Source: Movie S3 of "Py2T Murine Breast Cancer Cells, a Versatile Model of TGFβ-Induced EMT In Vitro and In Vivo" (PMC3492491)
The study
The authors isolated a cell line, Py2T, from a breast tumour of an MMTV-PyMT transgenic mouse (FVB/N background). They test how the growth factor TGFβ affects the cells' shape, markers, migration and invasion in culture, and how the cells behave after transplantation into mice.

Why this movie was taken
It is live imaging of Py2T cells on flat (2D) tissue culture plastic, the comparison for the same cells grown in 3D Matrigel. These are the Py2T cells, not the long-term TGFβ-treated subline (Py2T LT), which has its own movie. Single panel, greyscale transmitted light (looks like phase contrast), with no fluorescent marker described. The instrument and frame interval are not stated for this movie. A printed clock starts at day 0, 0:00 and reaches day 1; the hour in the last frame is hard to read. The printed scale bar appears to be 200 µm. Many of the 693 frames are repeats (about 297 distinct).

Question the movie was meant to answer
How do Py2T cells look, arrange themselves and move on plastic over time?

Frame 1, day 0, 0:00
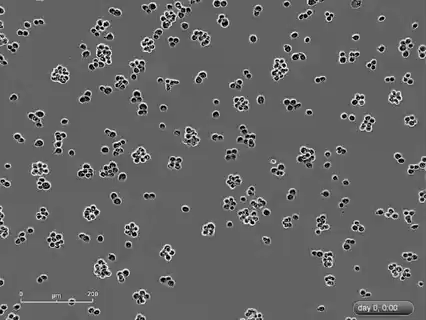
These are Py2T cells, tumour epithelial cells whose origin lies in mammary expression of polyoma middle T, an oncoprotein known to drive Src, PI3K and Ras-MAPK signalling. In other cultured epithelia, integrins grip matrix proteins adsorbed to the plastic, Rac and Arp2/3-driven actin pushes out lamellipodia, and E-cadherin couples neighbours into cohesive islands; TGFβ can loosen that coupling through epithelial-mesenchymal transition. No TGFβ is mentioned for this movie, so it should show what these cells do by default on a stiff, flat surface, where Matrigel's surrounding matrix is absent: whether they spread, join into sheets or wander singly.

At the start the cells are still in a barely attached state, probably soon after seeding. Nearly all are round, roughly 15–20 µm across, with bright phase halos showing that they stand tall, and I see no broad lamellae. Cortical tension is probably still holding them spherical because adhesions are too few to resist it. They sit as singles, pairs and compact clumps of up to a dozen or so cells, with bare plastic between. The clumps could be remnants of incomplete dissociation or cells that stuck together in suspension; cadherin adhesion would explain either, but one frame cannot distinguish them or show that junctions have matured.

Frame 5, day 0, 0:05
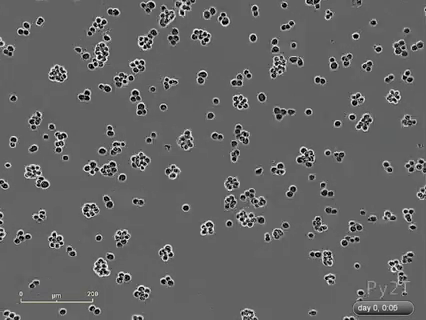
The Py2T cells are still mostly unanchored, and they are being moved more than they are migrating. Over about five minutes on the clock, several small units shift 30–40 µm, many of them in a similar direction, while some neighbouring singles stay almost in place. That would be several µm per minute, too fast for typical epithelial crawling, and the moving cells stay round with no leading lamella. Rolling or drifting in gentle medium currents after seeding is the likelier cause; the stationary cells may have made their first integrin contacts, though they could simply be sheltered from flow.

Most clumps keep together, so their cells hold each other better than the small units hold the plastic. Within clumps, cells change places: a loose chain packs into a tighter group, and a single cell comes to lie against a nearby clump. Early, weak cadherin bonds would permit such rearrangement, but settling and tumbling could also produce it. No cell has visibly spread yet.

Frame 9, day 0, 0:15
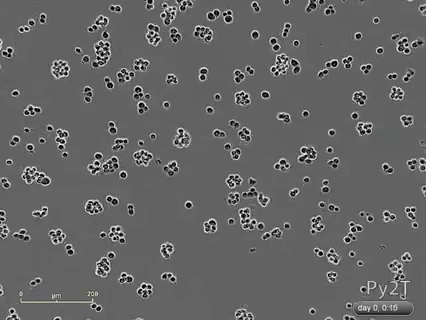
Py2T cells are beginning to consolidate with one another before they spread. Over about ten minutes, an open chain of several cells folds into a tight group, a loose branched group packs into a compact clump, and a small unit containing one large cell closes up against its neighbouring clump. Early cadherin bonds, reinforced by cortical actin, would favour such packing because rounder groups gain cell-cell contact, though collision and tumbling could bring cells together without active adhesion.

Attachment is still weak and reversible: one doublet swings round and moves away from its neighbours, and two adjacent singles separate further. Much of the remaining movement, about 10 µm, is shared by cells across the field and so probably reflects stage or field drift rather than migration. That leaves most clumps nearly stationary, consistent with early anchorage or simply with resting on the plastic. The cells remain round and halo-bright, with no clear lamellae, so integrin-driven spreading is not yet evident.

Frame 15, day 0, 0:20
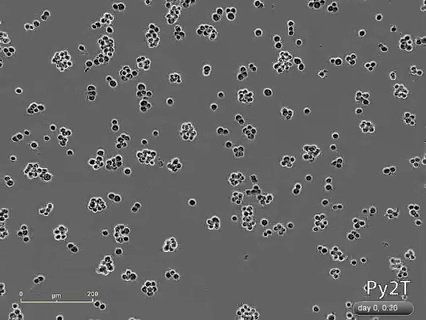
Py2T cells are still working mainly on their contacts with each other rather than on the plastic. In one large clump, a cell that stuck out at the edge is drawn into the mass within the first part of the interval, and the clump stays rounder afterward; a nearby doublet also becomes more compact. This fits growing cadherin contact pulled tight by cortical actomyosin, although a doublet can look shorter simply by tilting. Compaction is not universal: one elongated clump opens into a curved chain whose lower end extends toward a single cell, so its bonds remain easy to remodel.

That single cell now carries a thin spike, which swings from one side to another within minutes. It could be a first exploratory filopodium, but such free swinging suggests an unanchored process or attached debris. Most cells otherwise share a shift of roughly 10 µm, probably field drift, and keep their round outlines, so spreading has not begun.

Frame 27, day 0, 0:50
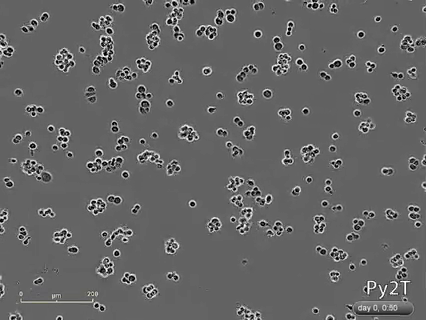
Py2T cells are now loosening some clumps, and a few are starting to lose their spherical form. One compact clump opens over about twenty minutes into a curved chain and sheds cells at its edge, then stays open to the end of the interval; a second clump unfolds into an arc. Early adhesion to the plastic may be starting to compete with weak cadherin bonds, though a tall cluster settling under gravity would look similar. The earlier emphasis on consolidation was therefore too general: packing is local and reversible. Several doublets do round into ovals with a shared outline, as tighter junctions would produce; in one small stack the halo dims as this happens, so its cells are probably also beginning to flatten.

One cell beside a clump broadens and loses its bright halo, staying that way. It may be the first to flatten, but its smooth edge and lack of a lamella also fit swelling of a dying cell. A single cell becomes teardrop-shaped, possibly through an early protrusion. Most cells remain round, so general spreading has not begun.

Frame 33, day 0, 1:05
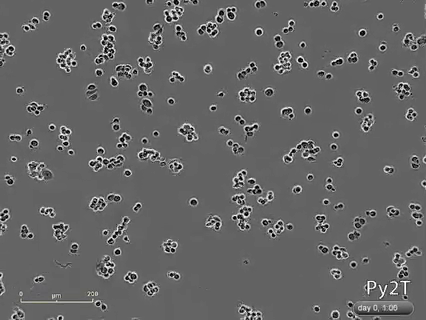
Py2T clumps are still remodelling faster than they spread, but a few more cells now show signs of gripping the plastic. The open curved chain straightens into a nearly linear row without breaking apart, and another clump loosens on one side until a string of cells links it to a small neighbouring group. Its cells therefore keep enough adhesion to stay connected while changing partners. Traction from early integrin contacts could pull such rows out, though passive unrolling of a settling cluster remains possible.

The broad, low-halo cell beside its clump persists and now shows a darker centre, perhaps its nucleus. A similarly dim, granular margin appears at the edge of another clump, and one cell of a nearby doublet also darkens. These changes fit early flattening, although swelling or dying cells could look alike. The teardrop-shaped single appears round again, so its earlier shape was probably not a stable protrusion. Most cells remain round, with no clear lamellipodia or directed crawling.

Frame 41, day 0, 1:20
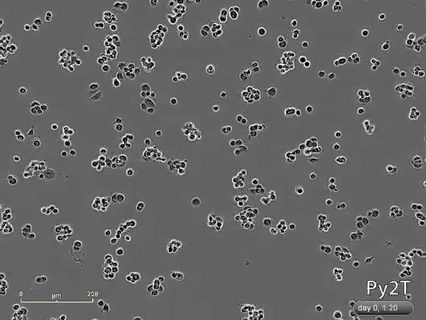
The first Py2T cells are now changing from round to angular, the best evidence so far that some are gripping the plastic. One low-halo cell in a small vertical group becomes wedge-shaped, a single that was round draws out into a short spindle, and dim, pointed cells appear at the edges of several clumps. Rounded cells rarely take such shapes without anchors, so integrin adhesions and actin protrusion are probably beginning to outpull cortical tension. None shows a clear broad lamellipodium.

Clumps loosen at the same time. One opens into a looser group, with a dim, angular cell now between it and the nearby teardrop-shaped cell. Another elongates toward the strand from its neighbour and nearly bridges the gap, whereas a stacked group packs tighter, so cohesion persists while partners change.

The broad cell beside its clump grows fainter; it could be thinning as it spreads, but a dying, leaking cell would also fade. Most cells remain round.

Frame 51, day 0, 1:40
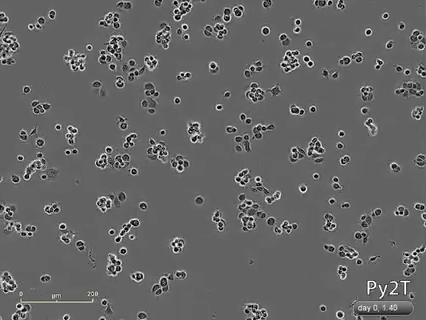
Py2T cells are now spreading in earnest, though still only a minority. The clearest is a cell beside a compact clump: already angular at 1:20, it becomes a dim star with several points within about ten minutes and stays that way. Such points need anchors, so integrin adhesions probably now hold actin-rich protrusions in several directions, before any front-rear polarity appears. The teardrop-shaped cell draws out into a longer spindle, and the wedge-shaped cell flattens further. The broad, faint cell gains an angular, irregular margin, which favours spreading over my earlier suggestion of dying, without excluding it.

Cell-cell bonds are still being renegotiated. The strand that nearly bridged two clumps parts, and both sides pull into rounder groups. Another clump breaks open, releasing a round cell while dim, angular material extends from the rest, whereas a small group joins its neighbours into a chain. Substrate traction may be competing with still-weak cadherin junctions, but tumbling could contribute. No cell clearly migrates.

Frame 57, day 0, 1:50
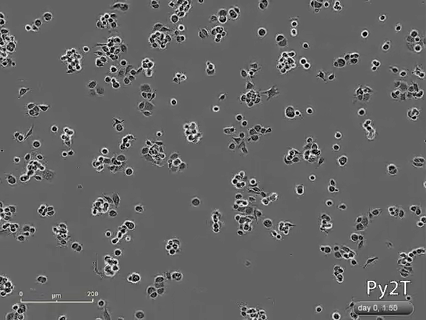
Py2T spreading is now gaining pace, with more cells at clump edges and among the singles gripping the plastic. The star-shaped cell keeps its place beside the compact clump while its arms lengthen, widening its span from roughly 40 to 60 µm in about ten minutes. One arm now reaches toward the clump. Actin-driven extension anchored by new integrin adhesions would explain this; the opposing arms leave it without a clear front or rear.

Elsewhere, a round single becomes angular and pointed, and two dim, rounded cells beside another clump draw out into wedges. Edge cells have free plastic to grip, which probably explains why spreading often starts there while the halo-bright cells inside stay piled up.

Cohesion persists alongside this traction: one elongated clump packs into a rounder mass, with low, flattened-looking cells at its margin. The broad, faint cell stays in place, consistent with attachment but not proof of health. Most isolated cells remain round, and I see no sustained crawling.

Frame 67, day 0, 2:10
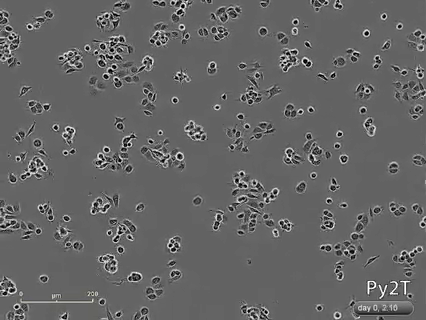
Py2T spreading is now moving from individual edge cells into whole clumps, and most of this change comes in the second half of the interval. In the large central group, the compact upper clump loosens, and its dim, wedge- and spindle-shaped cells fill the gaps toward the clusters below, making one loose aggregate. Two neighbouring clumps to its left also become joined by flattened, elongated cells. Clumps thus seem to flatten and fuse rather than scatter: integrin traction probably pulls cells down and outward while cadherin contacts keep many of them together.

Fine spikes now radiate from several clumps, including a small one that was smooth-edged. They are probably filopodia probing the plastic, though retraction fibres could look similar. The wedge above the star-shaped cell's clump stretches into a spindle, while the star itself holds its place without clearly widening.

Attachment remains uneven: one compact clump and many isolated cells stay round and halo-bright. I still see no sustained crawling.

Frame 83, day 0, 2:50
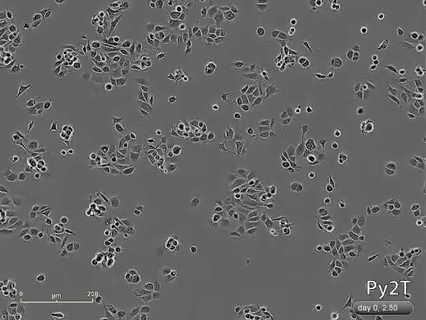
Py2T cells are now turning piled clumps into flat epithelial islands. The clump beside the star-shaped cell flattens into low, polygonal cells with straight shared borders, and the star now sits against its edge. The large upper aggregate also spreads, joining neighbouring clumps. This probably reflects integrin-anchored, Arp2/3-driven spreading while cadherin junctions hold neighbours together, although phase contrast cannot show the junctions themselves.

The compact central clump stays round and halo-bright for about half an hour, then flattens at its margin within the last ten to twenty minutes, leaving tall cells in the middle. Nearby, a spread group opens a gap ringed by thin, concave cell edges, as contractile actomyosin pulling between anchored cells would produce.

Many singles stay round despite free plastic on all sides, so my earlier explanation of edge spreading is incomplete. Cadherin contact might promote spreading through Rac or PI3K, or the isolated cells may be less healthy. Sustained crawling is still not evident.

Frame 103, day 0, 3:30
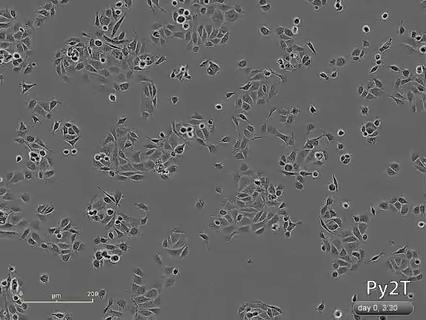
Py2T spreading has now reached the groups that resisted it longest. Two smooth, tightly rounded four-cell clumps low in the field open into flat, angular cells within about twenty minutes of 2:50 and then stay flat, as if integrin traction had overcome their shared cortical tension. Most of their cells remain neighbours. The central clump also flattens further and reaches the cluster below it, although halo-bright cells still sit on top of several islands.

Several isolated round cells have become spiky or angular, so many of the singles I thought might be unhealthy were probably just slower to attach. Cell-cell contact may speed spreading, but it is not required. A few singles and one doublet stay round.

Crawling may be starting: one lone cell below the central gap elongates and moves steadily about 45 µm in forty minutes, roughly 1 µm per minute, while nearby debris barely shifts, ending with a thin tail behind it. This suggests front-rear polarity, with Rac-driven protrusion ahead and actomyosin retraction behind, though most cells spread without travelling far.

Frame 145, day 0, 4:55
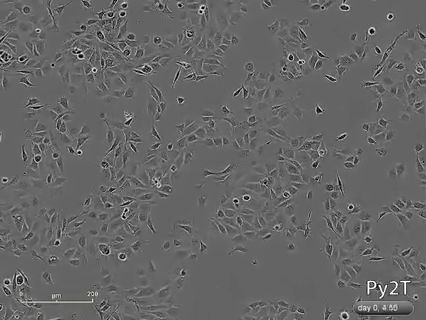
Py2T cells have now mostly finished flattening, and their islands are opening and merging into a loose, interlinked network. Beside the left-hand islands, a compact cluster opens within about thirty minutes into a chain that meets the group above it, while the stacks in neighbouring islands shrink to a few bright cells. Integrin traction has probably overcome clump tension, while cell-cell contacts keep many neighbours linked. The cells are not a tight sheet: many become wedges or spindles with gaps between them, and several line up into a strand about 160 µm long near the right edge. This could reflect weak junctions, or simply room to spread; it does not by itself show EMT.

Attachment fates diverge. One of two adjacent round singles becomes angular while the other stays round. Another single, round until about 4:15, turns into a bright, lobed cluster and stays so, suggesting apoptotic blebbing. The lone cell that had crawled halts by about 4:00, loses its tail, turns triangular and slips back nearly 30 µm. Its polarity was therefore short-lived, and persistent migration remains unproven.

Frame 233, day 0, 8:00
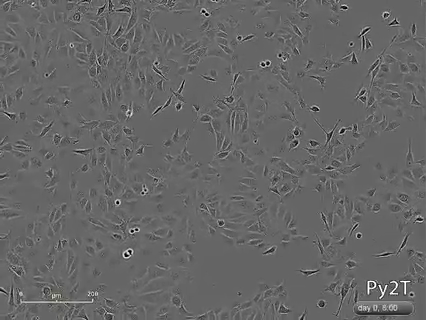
Py2T cells have moved from spreading to migrating, and their islands are merging into a thin, loose sheet. On the left, a bare gap over 100 µm wide fills gradually as cells enter from both sides; one trails a long tail around 6:30–7:00. The upper group stretches into a chain, then separates into singles and small sets as cells change neighbours. This settles my doubt about migration, though not its persistence in single cells. Rac-driven protrusion with actomyosin retraction probably moves them, while renewable cadherin contacts let them swap partners. Free space alone could permit this without EMT.

The cells also look fainter, as further flattening would make them. Side-by-side spindles align in the central island, perhaps through contact guidance by neighbours.

Division is now visible. Near the upper right, a round cell becomes a doublet around 7:00, and slender spindles occupy that place by 8:00. Right of the upper centre, a flattened cell rounds up around 7:40 and is a bright pair at 8:00; in other cells, CDK1-driven kindlin loss dissolves focal adhesions at mitotic entry (PMC9106588). The largest bright pair was a single round cell at 4:55, so it probably divided without spreading. The lobed cluster from 4:15 never re-spreads, supporting death, and a smaller pair stays bright throughout, probably dying or unattached.

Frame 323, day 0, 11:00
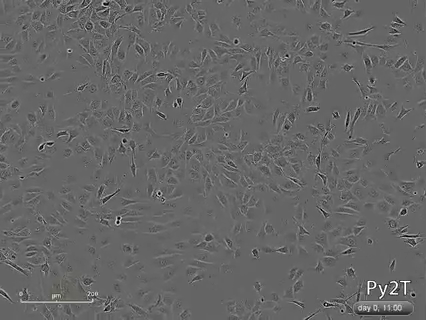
Py2T cells are now spreading into remaining space while continuing to divide. The pair formed at 8:00 re-spreads quickly: one partner flattens within about twenty minutes and the other by 8:50. In the left-hand sheet, a cell rounds around 9:20 and becomes a bright pair by 10:00. Its partners pull apart by 10:40 and lengthen, yet at 11:00 they are still halo-bright and joined by a narrow neck. This fits mitotic rounding and cytokinesis, with abscission and the rebuilding of integrin adhesions still incomplete.

Cells also scatter into the bare area below the central island, as singles and small groups rather than a tight front. The sheet grows more even, yet its cells stay spindle-shaped to angular, and partners change. Weak, renewable cadherin contacts would permit this. Near the dividing cell, a round cell flattens by 8:30; probably the same one later extends a long process, then shortens it without travelling far, so polarity need not bring persistent migration.

The largest bright pair stays round until about 10:00, then flattens one partner after the other by about 10:40, so several hours of rounding need not mean death. The smaller pair stays bright.

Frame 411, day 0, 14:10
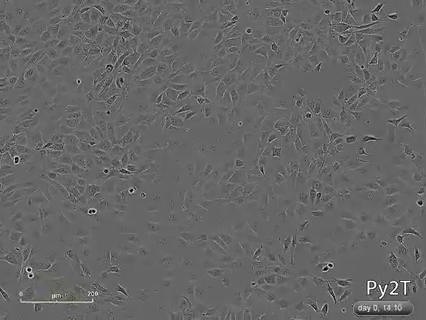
Py2T cells are now flowing together as a loose sheet while a wave of division passes through it. Cells crowd into the left-hand sheet and close much of its bare area, while the once-crowded centre thins and another gap opens to its upper right; the apparently bare area stays near 13% of the field. The persistent bright pair shifts about 75 µm left and slightly up as another round cell moves down, so field drift alone cannot explain this. Actomyosin traction passed through cadherin contacts probably moves neighbours together, but weak junctions would let the sheet tear. It is therefore not simply becoming more even.

Rounded cells and pairs roughly double across the field around 12:15–12:25, then fall back by 13:00, suggesting partly synchronised mitoses. Outcomes differ. Low on the left, two cells round up around 12:00 and are pairs by about 12:20. One pair re-spreads as two spindles by 12:40; the other draws out a thin strand by 12:30, then its partners come back together and stay round. The pair that had elongated by 11:00 likewise shortens into a bright, compact body by 14:10. Delayed abscission could tether such partners, as could poor adhesion.

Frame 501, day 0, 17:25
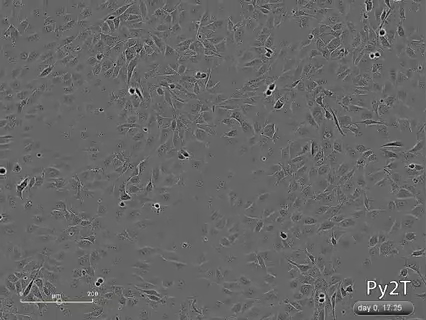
The Py2T sheet is still redistributing rather than settling. The bare area to the upper right fills, cells stream into the upper centre, and the left-hand sheet, which had been crowding, thins and opens. Most bodies that can be followed now move right, downward or both, one in the upper field by about 175 µm. A round cell on the left goes about 80 µm toward the centre and down, whereas the rejoined pair from 10:00 goes out to the left edge by about 15:35 and on down it. The left side is therefore being stretched, not simply drifting. Traction from crawling cells, passed on through yielding cadherin contacts, would explain this.

Division continues alongside, and recovery times differ. Low on the right, an angular cell of 15:10 is round by 15:25, a bright pair by 15:50, dark by 16:15 and flat and angular by 16:45, as expected if mitosis disassembles adhesions and daughters rebuild them within an hour. A similar pair low on the left stays round until 17:25. The small pair that had stayed bright since about 5:00 finally loses its roundness, one partner at a time, by 15:35, so its re-spreading was probably delayed, not blocked. The rejoined pair is still round when it reaches the edge. In another, one partner elongates while the other stays round and separates, perhaps through damage or poor adhesion.

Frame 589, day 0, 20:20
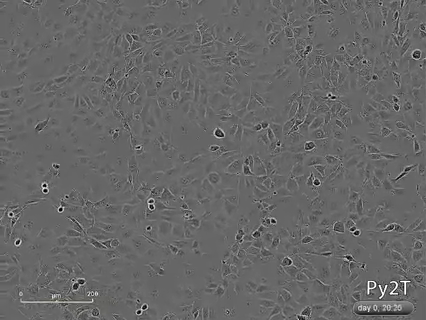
More Py2T cells are dividing, while the sheet keeps flowing in one general direction. On the right, rounded cells and pairs roughly double between 18:30 and 19:25. In the clearest case, a bright pair at 18:55 darkens by 19:25 and is flat and polygonal by 19:55, as daughters rebuilding integrin adhesions would be. Seeding may have partly synchronised cell-cycle entry, although some round cells may be dying.

Recovery is slower on the left. There a flat cell rounds up around 18:05 and is a pair by 18:30, which is still round at 20:20. A flat neighbour rounds by about 19:20 and is a pair by 19:35; one partner flattens within half an hour while the other stays round. Sisters can thus differ in re-adhesion.

Bodies tracked in the left and middle of the sheet move about 70–130 µm right and down, and the polygonal pair at the gap's right border also shifts slightly right. The central gap narrows and is carried along, staying sparse below. Shared crawling forces across yielding junctions could explain this, although field drift may contribute to a movement so widely shared. The round pair low on the left is carried about 135 µm without flattening. Three more hours is long for healthy daughters, so it is probably poorly attached or damaged.

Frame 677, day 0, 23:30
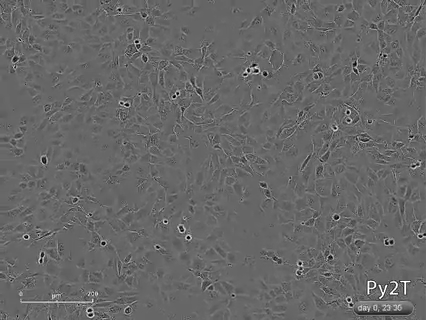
Py2T cells keep dividing and moving as a yielding sheet, which is still not fully closed after almost a day. Low in the gap, the border cells move right and down by roughly 100 µm while cells of the left-hand sheet follow by about 70 µm, so the opening travels with the flow. Openings still shrink overall: apparently bare area falls from about 8% to 5% of the field. Crawling forces shared through weak cadherin contacts would let the sheet advance without sealing at once.

Divisions remain unsynchronised. Near the right edge, a cell round at 21:26 is a pair by about 21:40 and stays round until it reaches the edge of view; a new pair appears nearby only in the last half hour. In the left-hand sheet, the pair formed at 18:30 stays round for about three hours before one partner flattens around 21:40, leaving the other round, so daughters can restore integrin adhesions independently.

A single cell stays round for two hours while moving about 80 µm, perhaps poorly attached or delayed in mitosis. Above the centre, one cell rounds by 22:55 and is a pair by about 23:15; a large neighbour then rounds and splits by 23:30. The bright cluster left there is therefore best explained by neighbouring divisions.

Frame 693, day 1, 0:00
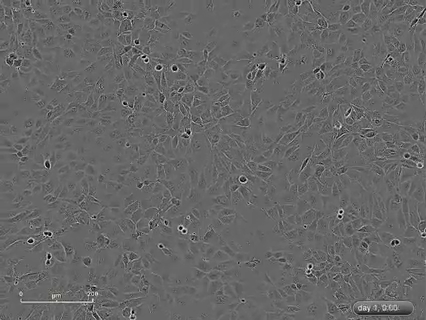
Py2T cells end the first day still dividing, in a thin sheet with only small openings left, so that apparently bare area is down to about 4% of the field. On the right, a cell that was still round at about 23:35 is a bright pair by 23:45 and stays one, fitting cytokinesis; an older pair nearby also stays round. Just below the new pair, a dark, low cell rounds up, looks paired by 23:45 and dims into an elongated form by 23:55. If this is division, it required little detachment; brief contraction is the alternative. Left of the bright cluster above centre, two neighbouring cells become round by 23:55, probably entering mitosis. The cluster itself dims into fewer, more angular bodies, as daughters re-spreading would.

Over the day, then, these cells spread from clumps, moved both together and as individuals, and divided, covering the plastic without settling into a regular cobblestone. Other work describes Py2T cells as epithelial but lacking a defined cobblestone form and already co-expressing epithelial and mesenchymal markers (PMC6092323). Yielding junctions and strong substrate traction would fit such a partial EMT, but without markers this movie does not establish it.

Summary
Py2T cells turn from suspended spheres into a migrating, dividing, loosely joined sheet within a day on plastic. Integrin adhesion and actin protrusion probably flatten them against cortical tension, while cadherin contacts that break and re-form keep many neighbours together; none of these molecules is imaged. From 0:00 to about 1:05 the cells are round, alone or in clumps, and much of their movement is passive drift or regrouping. From 1:20 individual cells become angular, and by 2:50 many clumps have flattened into islands of polygonal and spindle-shaped cells, with slower groups following by 3:30. By 4:55 most cells have spread. Between 4:55 and 8:00 they migrate clearly, invade gaps and exchange neighbours, and the first divisions appear. By 11:00 a thin, uneven sheet covers most of the field. Thereafter cells round up, form pairs and often re-flatten, consistent with division, with a burst around 12:15–12:25 and more round cells again from about 19:00. The sheet meanwhile shifts, and after 14:10 mostly in one direction. Apparently bare plastic falls from about 39% of the field at 2:50 to 24% at 4:55, 13% at 11:00 and 4% at day 1, 0:00.

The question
The movie answers the question clearly for overall form and arrangement, but only partly for movement. Py2T cells on plastic become flat, polygonal to spindle-shaped cells in a nearly closed, irregular monolayer rather than separate islands with smooth borders. The 0:00 and 1:05 frames show round cells, 2:50 shows clumps becoming islands, and 11:00 and day 1, 0:00 show the sheet. They are still short and closely packed beside the long, separate spindles of the TGFβ-treated subline in its companion movie, and in the untreated wound movie confluent Py2T cells advance as a continuous sheet, so their cohesion probably depends on density. Other work calls them epithelial without a defined cobblestone form, a partial EMT at baseline (PMC6092323). The cells move both individually and with neighbours, best seen between 4:55 and 23:30. Bodies followed after 14:10 travel roughly 20–55 µm per hour, but field drift may be included and single-cell persistence remains unknown. Without markers, the movie cannot establish junction strength or EMT state, and without the 3D movie it cannot show what Matrigel changes.

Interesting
Clumped cells often flatten before isolated ones: at 2:50 many islands are spread while numerous singles remain round. The TGFβ-treated subline, plated almost entirely as singles, loses about two-thirds of its bright rounding within about 15 minutes on its clock, whereas Py2T cells take about three and a half hours to lose half. Py2T cells may rely on contact or have weaker early substrate adhesion; different times since seeding could also contribute. I am moderately sure of the pattern, unsure of the cause. Plating verified singles and small clumps of both lines with a viability dye, with or without E-cadherin or β1-integrin blockade, would test this.

Round pairs recover very unevenly, even between sisters: some flatten within about an hour, one partner can stay round for more than three hours, and some pairs pull apart and rejoin. Delayed abscission, poor re-adhesion or damage could explain this. I am confident of the variation, less so that every pair is mitotic. Histone and membrane reporters with a caspase dye would separate these.

The sheet's flow changes direction once. Until about 14:10 cells converge on the left-hand sheet and tear the centre open; afterwards most bodies move right and down, carrying the narrowing gap with them. Weakly coupled traction could do this. I am moderately sure, since field drift may contribute, though neighbouring regions move by clearly different amounts. Nuclear tracking against fixed beads, traction microscopy and α-catenin depletion would test it.

